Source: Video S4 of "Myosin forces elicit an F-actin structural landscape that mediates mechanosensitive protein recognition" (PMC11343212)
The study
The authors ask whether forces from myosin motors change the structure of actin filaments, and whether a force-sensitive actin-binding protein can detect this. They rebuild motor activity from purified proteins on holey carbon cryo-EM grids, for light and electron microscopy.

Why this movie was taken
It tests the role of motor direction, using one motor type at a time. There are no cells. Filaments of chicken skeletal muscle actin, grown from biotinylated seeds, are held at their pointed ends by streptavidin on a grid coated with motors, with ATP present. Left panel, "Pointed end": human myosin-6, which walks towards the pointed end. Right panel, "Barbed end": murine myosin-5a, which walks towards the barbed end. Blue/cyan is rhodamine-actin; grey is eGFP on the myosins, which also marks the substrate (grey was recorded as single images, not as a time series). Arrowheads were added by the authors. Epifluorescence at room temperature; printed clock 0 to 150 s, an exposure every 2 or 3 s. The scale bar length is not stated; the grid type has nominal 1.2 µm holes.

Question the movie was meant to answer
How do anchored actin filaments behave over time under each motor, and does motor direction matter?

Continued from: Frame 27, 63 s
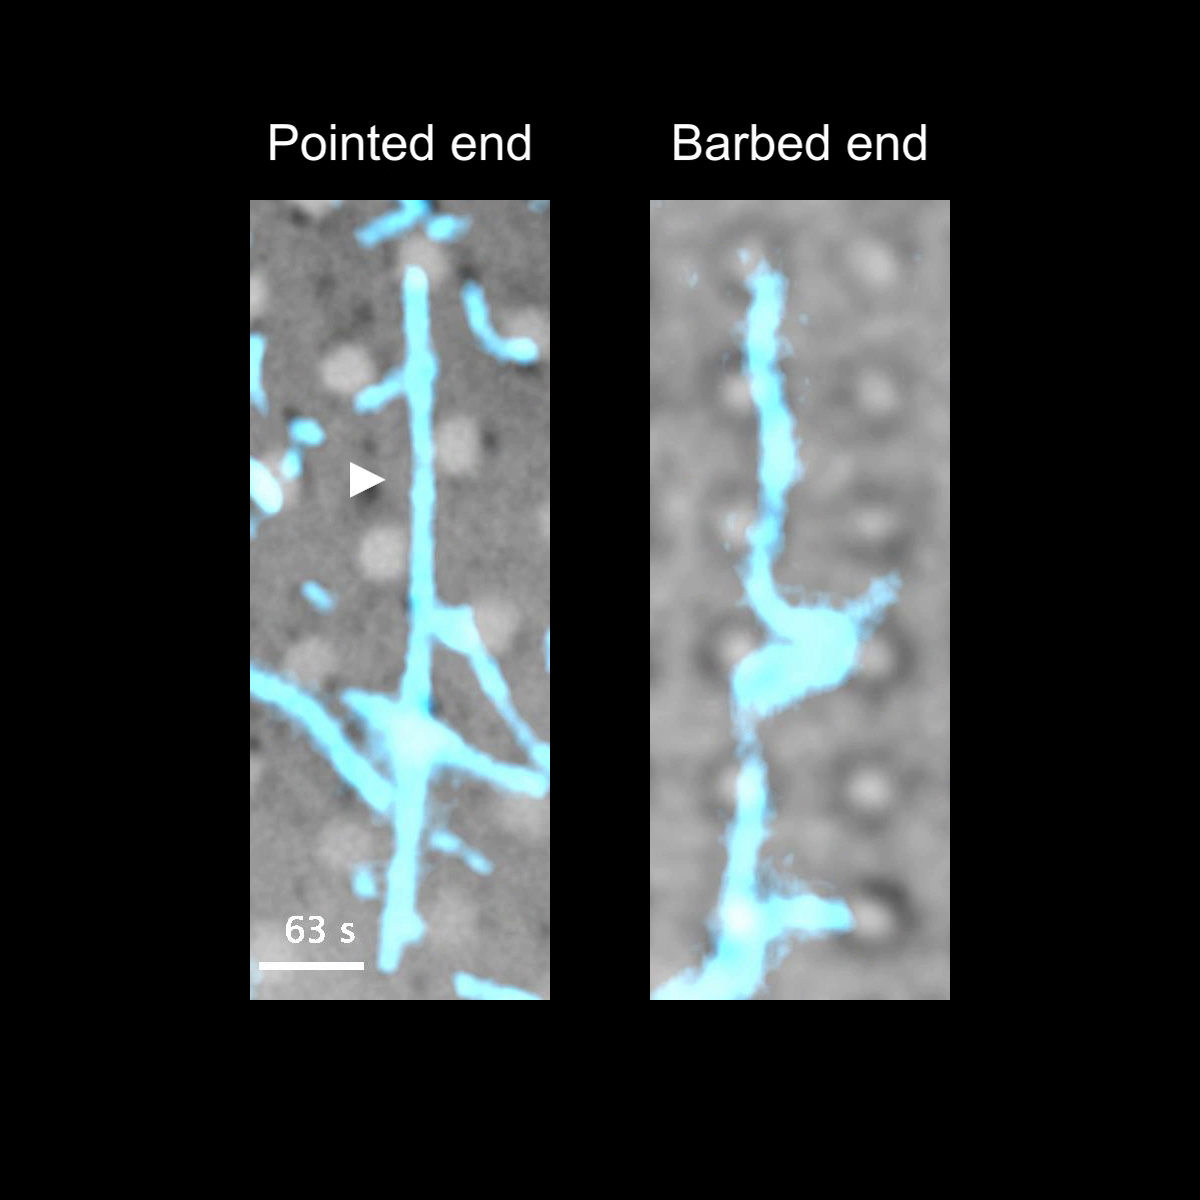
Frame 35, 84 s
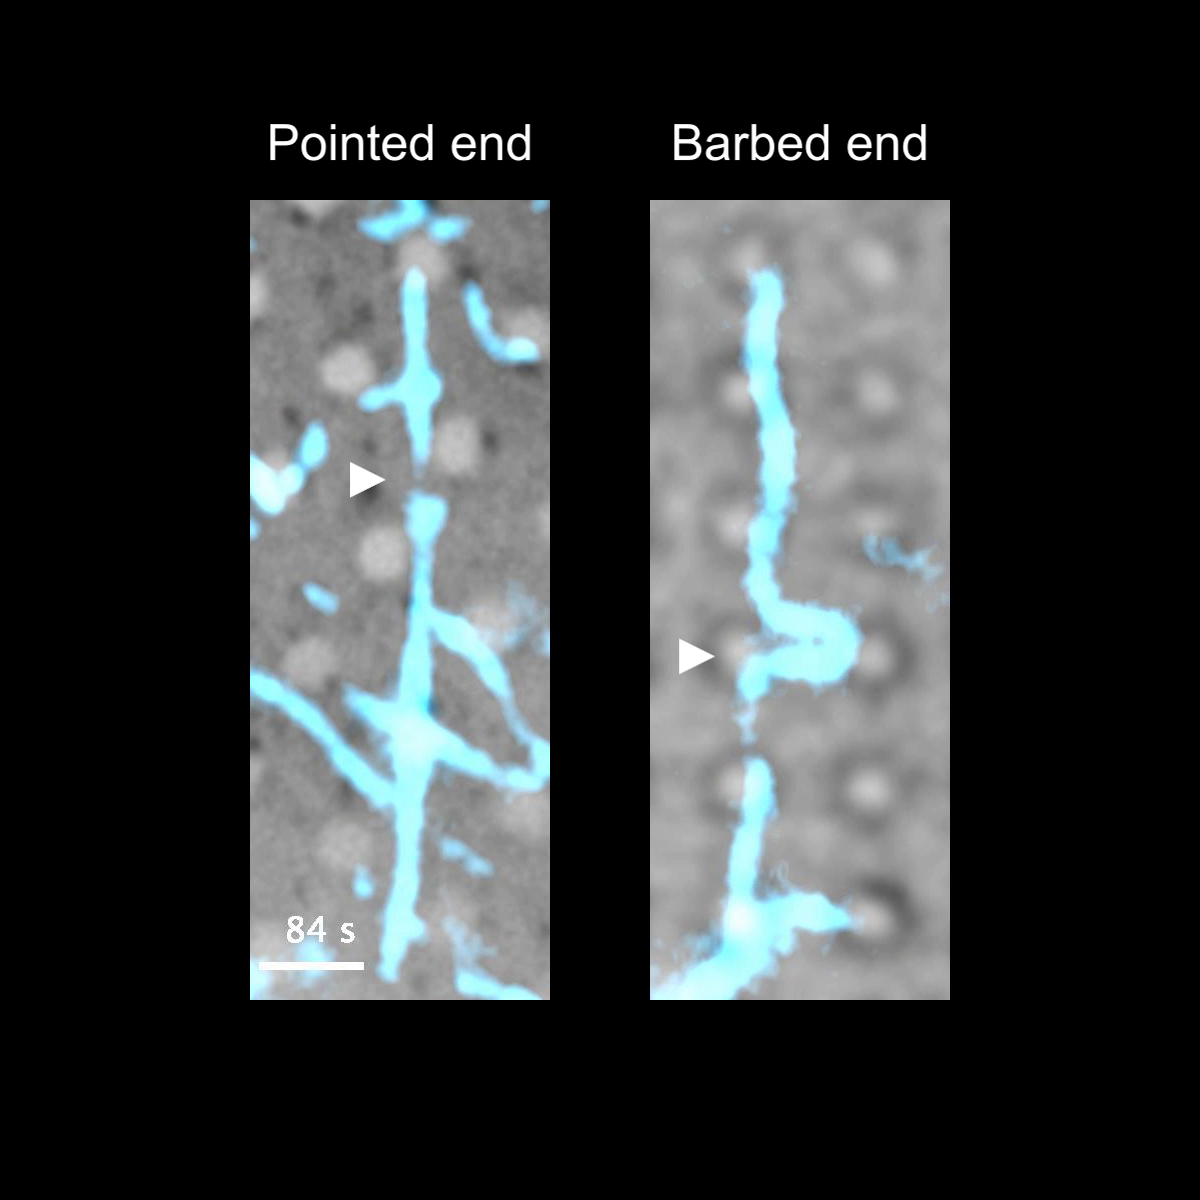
Myosin-6's long actin filament breaks. The waist seen at 48–57 s returns beside the authors' arrowhead by 75 s, dims by 81 s, and by 84 s is an almost empty gap of roughly 0.4 µm. The upper piece keeps its far end fixed, while the lower piece's far end advances only slightly, about 0.15 µm, in the direction expected if tension toward the barbed end pulled the strand apart. The lower piece's new end is a thick knob, probably recoiled or folded actin. How much force this takes is uncertain: actin tethers in an optical trap mostly ruptured near 6 pN (PMC7588232), a load several myosins of about 1 pN each could reach, although other pulling studies report far higher strengths. A weak spot or light damage may also have contributed. Dimming first could mean that strands of a bundle failed in turn, but the same waist had filled again once before.

Myosin-5a's filament stays buckled. A faint mobile filament leaves by 84 s, exposing the same two-armed hairpin and confirming that the blur was added signal. The link below now shows a gap, but it has faded and returned before and its flanking pieces hold position, so a break is not established.

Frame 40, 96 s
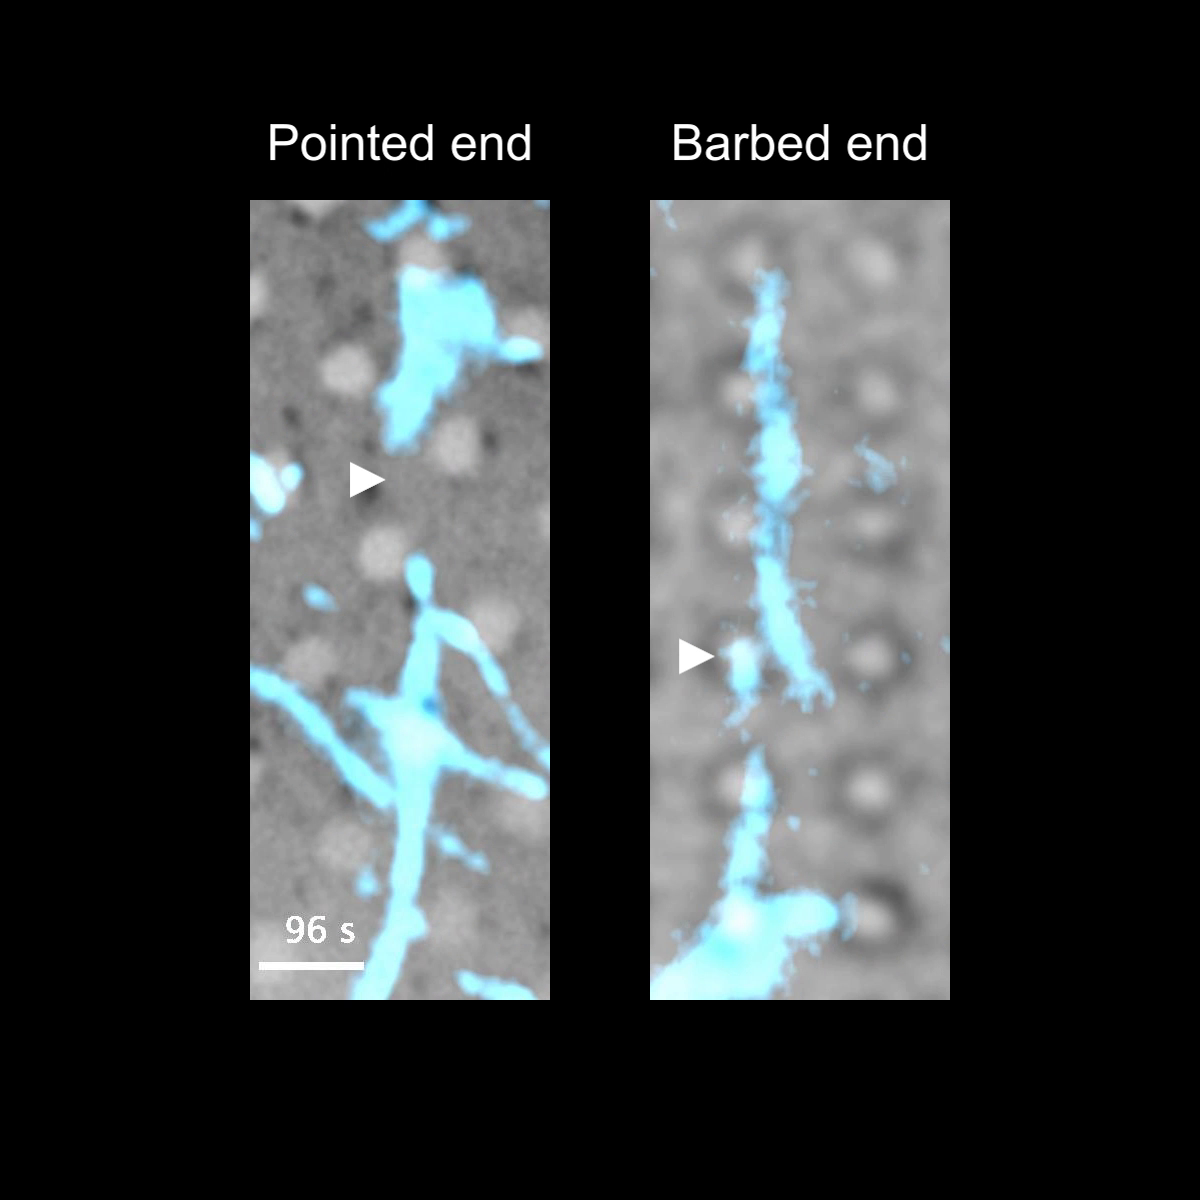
Myosin-6 now carries the severed lower piece of its filament away from the break. Its knobbed new end retreats at a steady pace, about 1.2 µm in 12 s, while its far end leaves the field. Simple elastic recoil would be fast and brief; this pace, about 0.1 µm/s, is of the same order as free gliding on myosin-6 in the authors' unanchored movie, so motors are probably pulling it barbed end first, freed of its anchor. The upper piece keeps its far end in place while its cut end swings freely, supporting a pointed-end tether there. By 96 s it blurs into a broad mass with its neighbour, from folding, motion or added actin.

Myosin-5a's hairpin persists through 93 s, then is gone by 96 s. Its upper arm has straightened into a free-ended strand about as long as that arm was, so a break lies near the fold's tip. The short piece by the arrowhead is about 1 µm shorter than the lower arm, so some actin was lost or a second break occurred near the arm's base. The fold's apparent radius, about 0.4 µm, is wider than the 0.2 µm at which bare actin breaks in other work (PMC3545444), so a sharper unresolved kink or light damage may have helped. The whole panel dims, so only the changed shape counts as evidence. The lower link remains uncertain.

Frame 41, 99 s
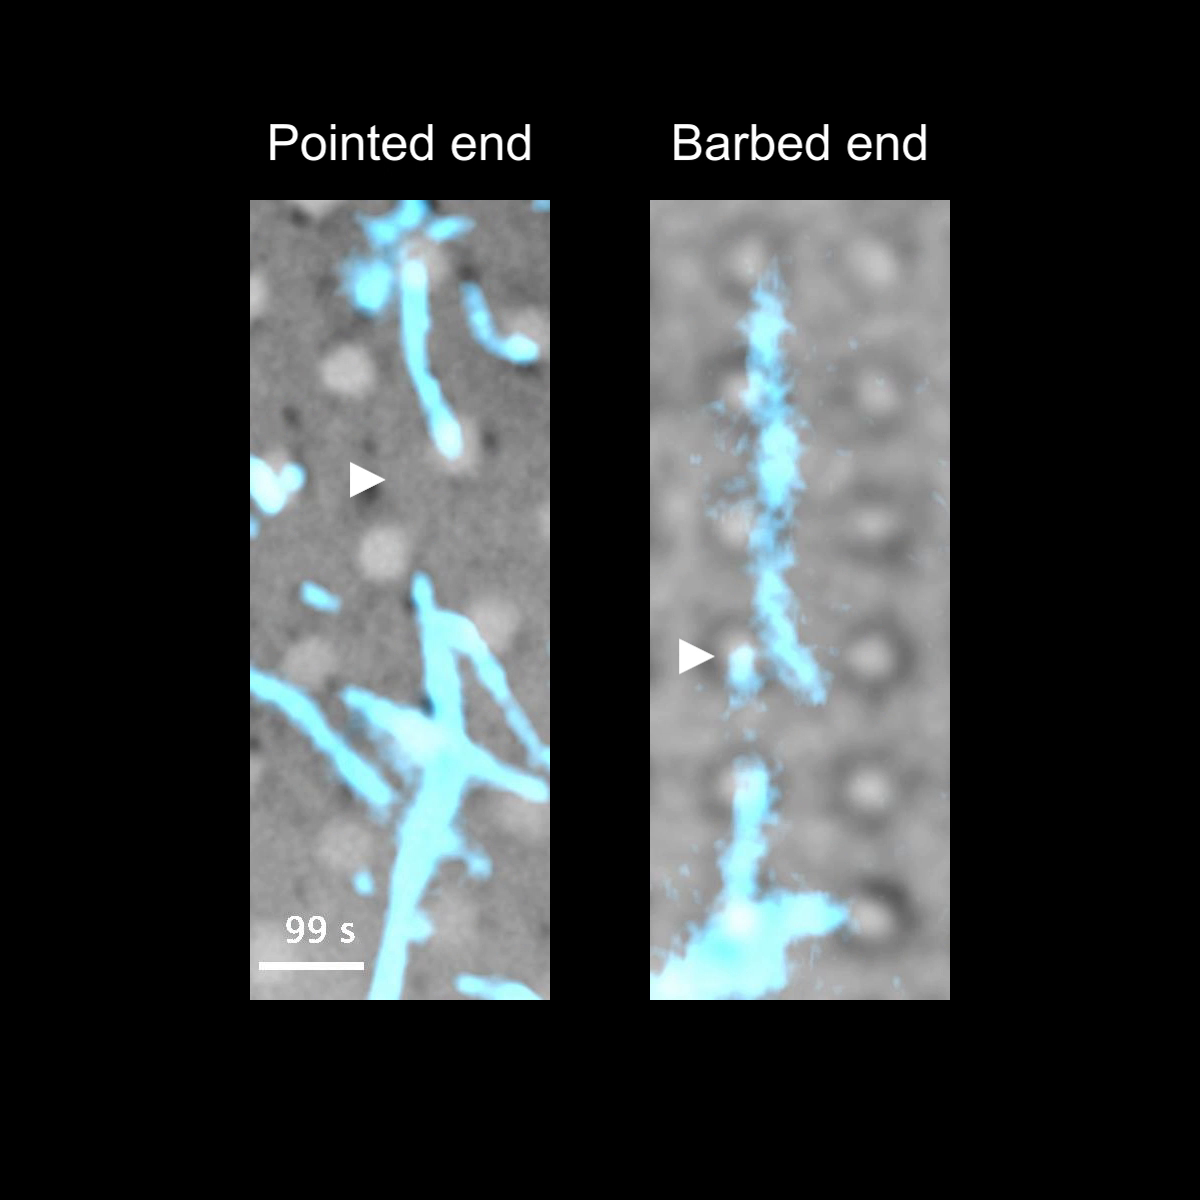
Myosin-6's anchored upper fragment is extended again, pulled or swung out from the fixed end that is probably its tethered pointed end. The broad mass of 96 s resolves into one smooth, gently curved strand, a separate hooked neighbour and a fuzzy patch near the anchor. Much of that mass was therefore probably moving or overlapping actin, and no lasting fold remains. The cut end has swung almost 1 µm sideways while the opposite end holds, as expected of a filament tethered at one end. The severed lower piece keeps retreating at its earlier pace, about 0.4 µm in 3 s, and its knob narrows to a thin tip, as if folded actin is being drawn out behind the motors.

Myosin-5a's buckle does not re-form. The straightened upper strand and the short piece by the arrowhead stay put and separate, supporting a break. The gap to the lower piece looks cleaner, but every filament in this panel is dim and ragged in the same exposures, so the faint link could simply have dropped below detection and its loss cannot be claimed.

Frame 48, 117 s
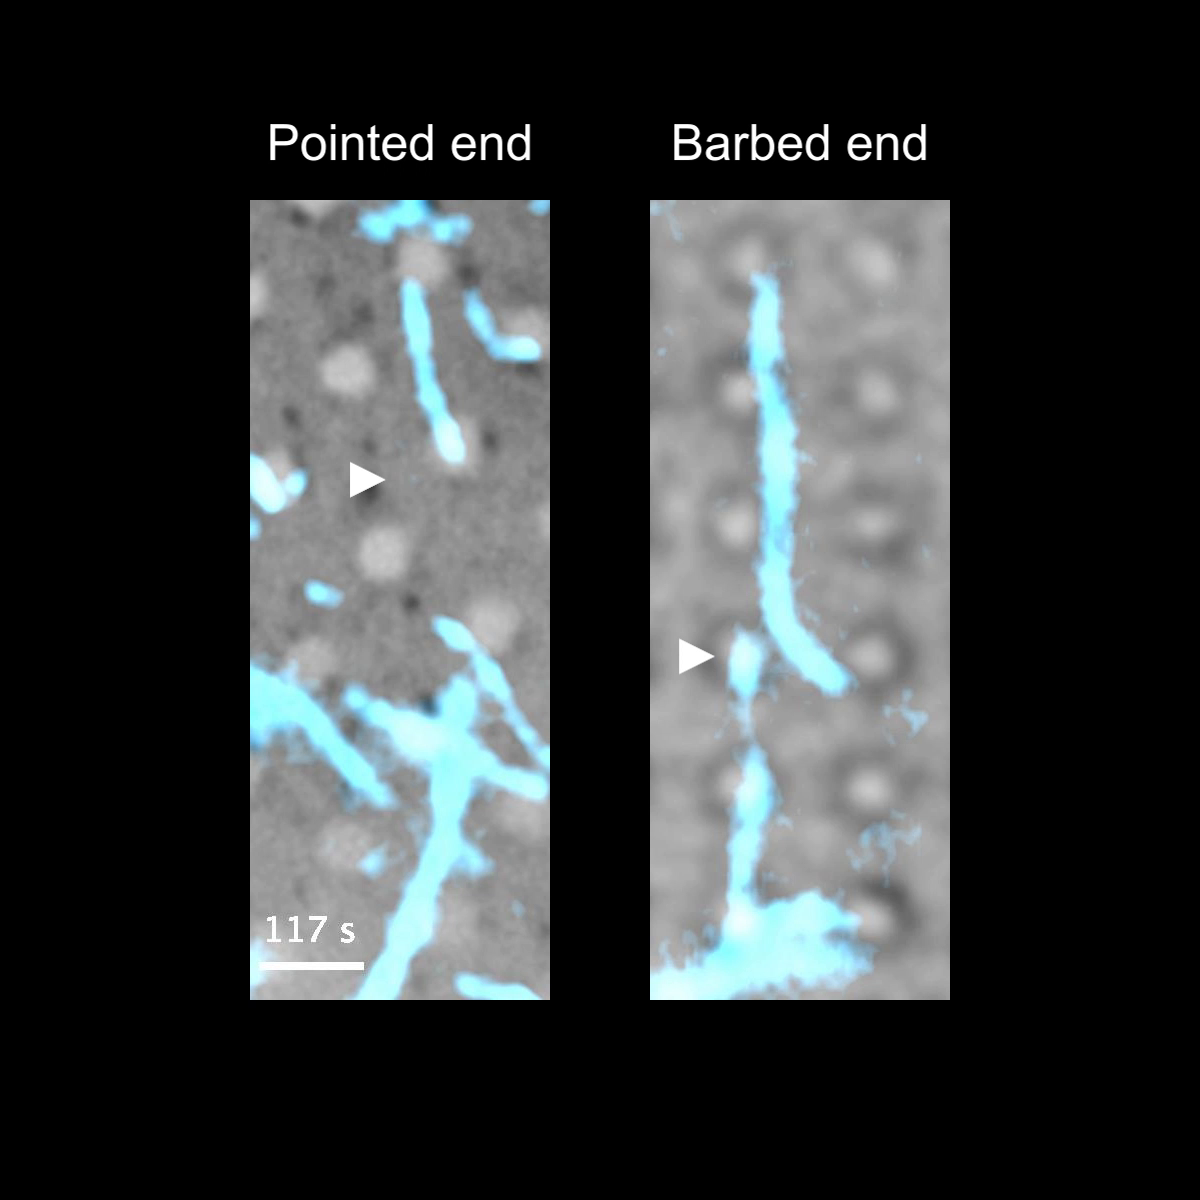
Myosin-6 keeps pulling the severed lower filament away, with only a brief hold-up where it meets a neighbour. The cut end retreats steadily to reach the upper tip of a side filament by 105 s, about 0.65 µm in 6 s, while the shaft kinks at 102 s and straightens again. The two tips stay merged at 108 s, which could be a short attachment or mere overlap. By 111 s the tail has dropped away, blurred by motion, as if released. It touches the neighbour lower down at 114 s and ends in a short stub at 117 s, nearly 2 µm back from its 99 s position. The average pace, about 0.1 µm/s, matches that before the contact, so neighbours deflect the filament more than they slow it. The anchored upper piece remains extended; its slight downward shift may mean the tether is yielding.

Myosin-5a does not buckle the broken upper strand again. Nor does the strand glide off, although unanchored actin on this motor travels about a quarter of a micrometre per second in the authors' companion movie, so something still holds it. Buckling probably needed the fold held on both sides, and the break removed one hold. The free end gradually curves outward, after a mobile filament apparently contacts it at 102–105 s. As the signal recovers, a faint thread again joins the short piece to the lower one.

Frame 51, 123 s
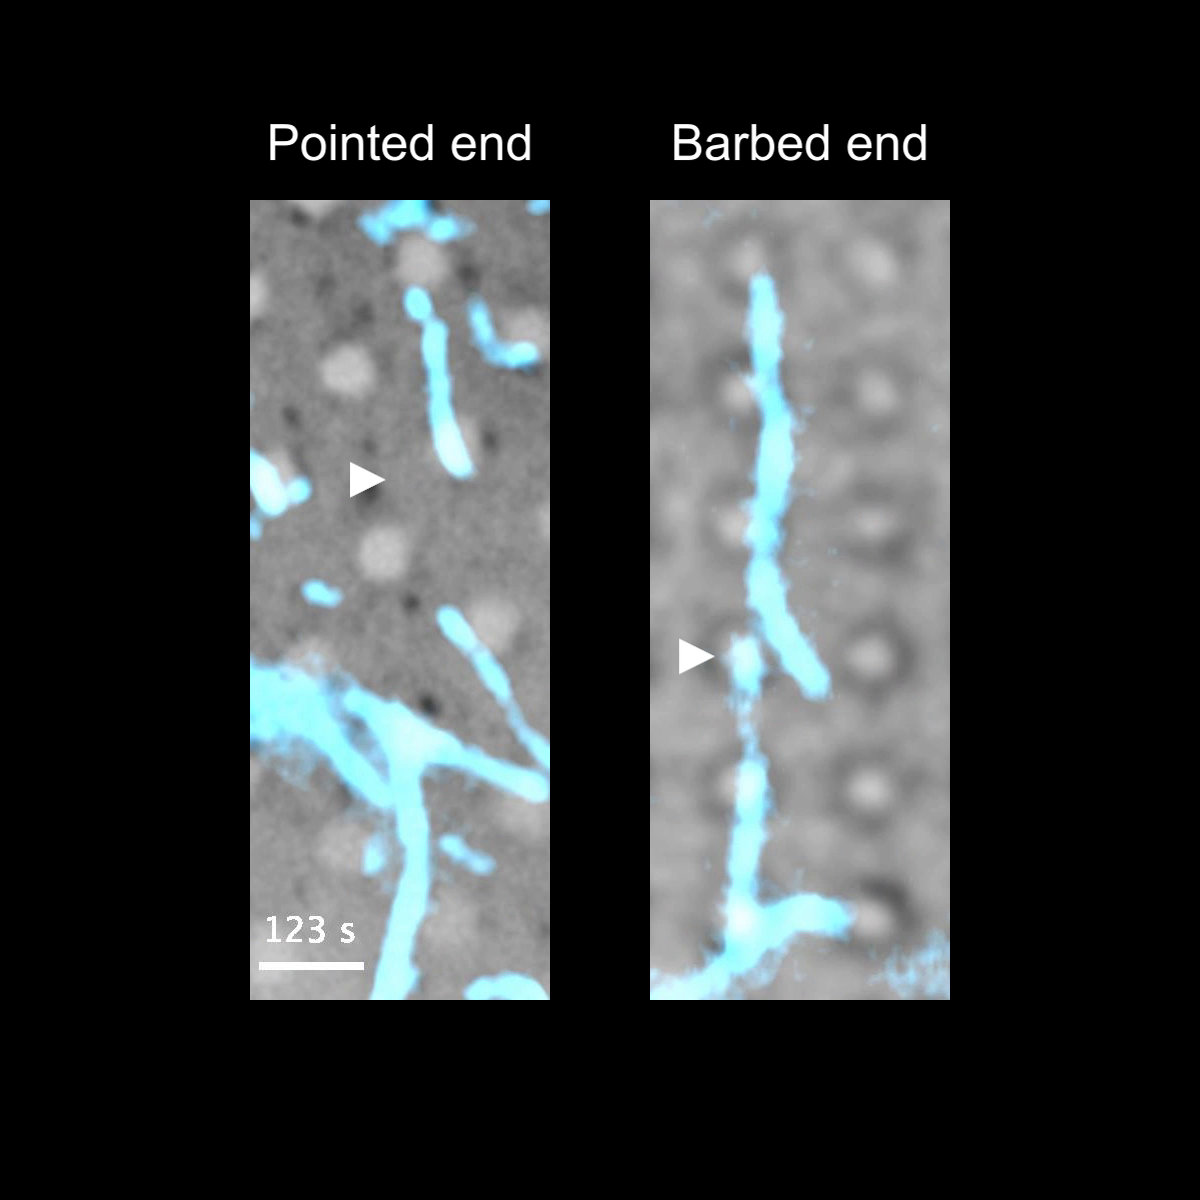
Myosin-6 continues to draw the severed lower filament away from the break while its contacts rearrange. The short stub beyond the crossing filament is gone by 120 s, so the cut end has probably been pulled back to that crossing, though overlap hides its tip. By 123 s the shaft has swung sideways, straightened and separated from a short filament beside it, much as expected when a lateral attachment lets go and the motors take up slack. The anchored upper piece now slips slightly: its cut end advances about a quarter of a micrometre by 120 s and its upper end follows less far by 123 s. A narrow neck forms just below that upper end, suggesting strain, partial breakage or a bend near the tether.

Myosin-5a's broken strand swings its free end back inward by 123 s, with no new buckle, consistent with compression having been relieved. The thread to the lower piece survives passing actin, strengthening the case that this link is intact.

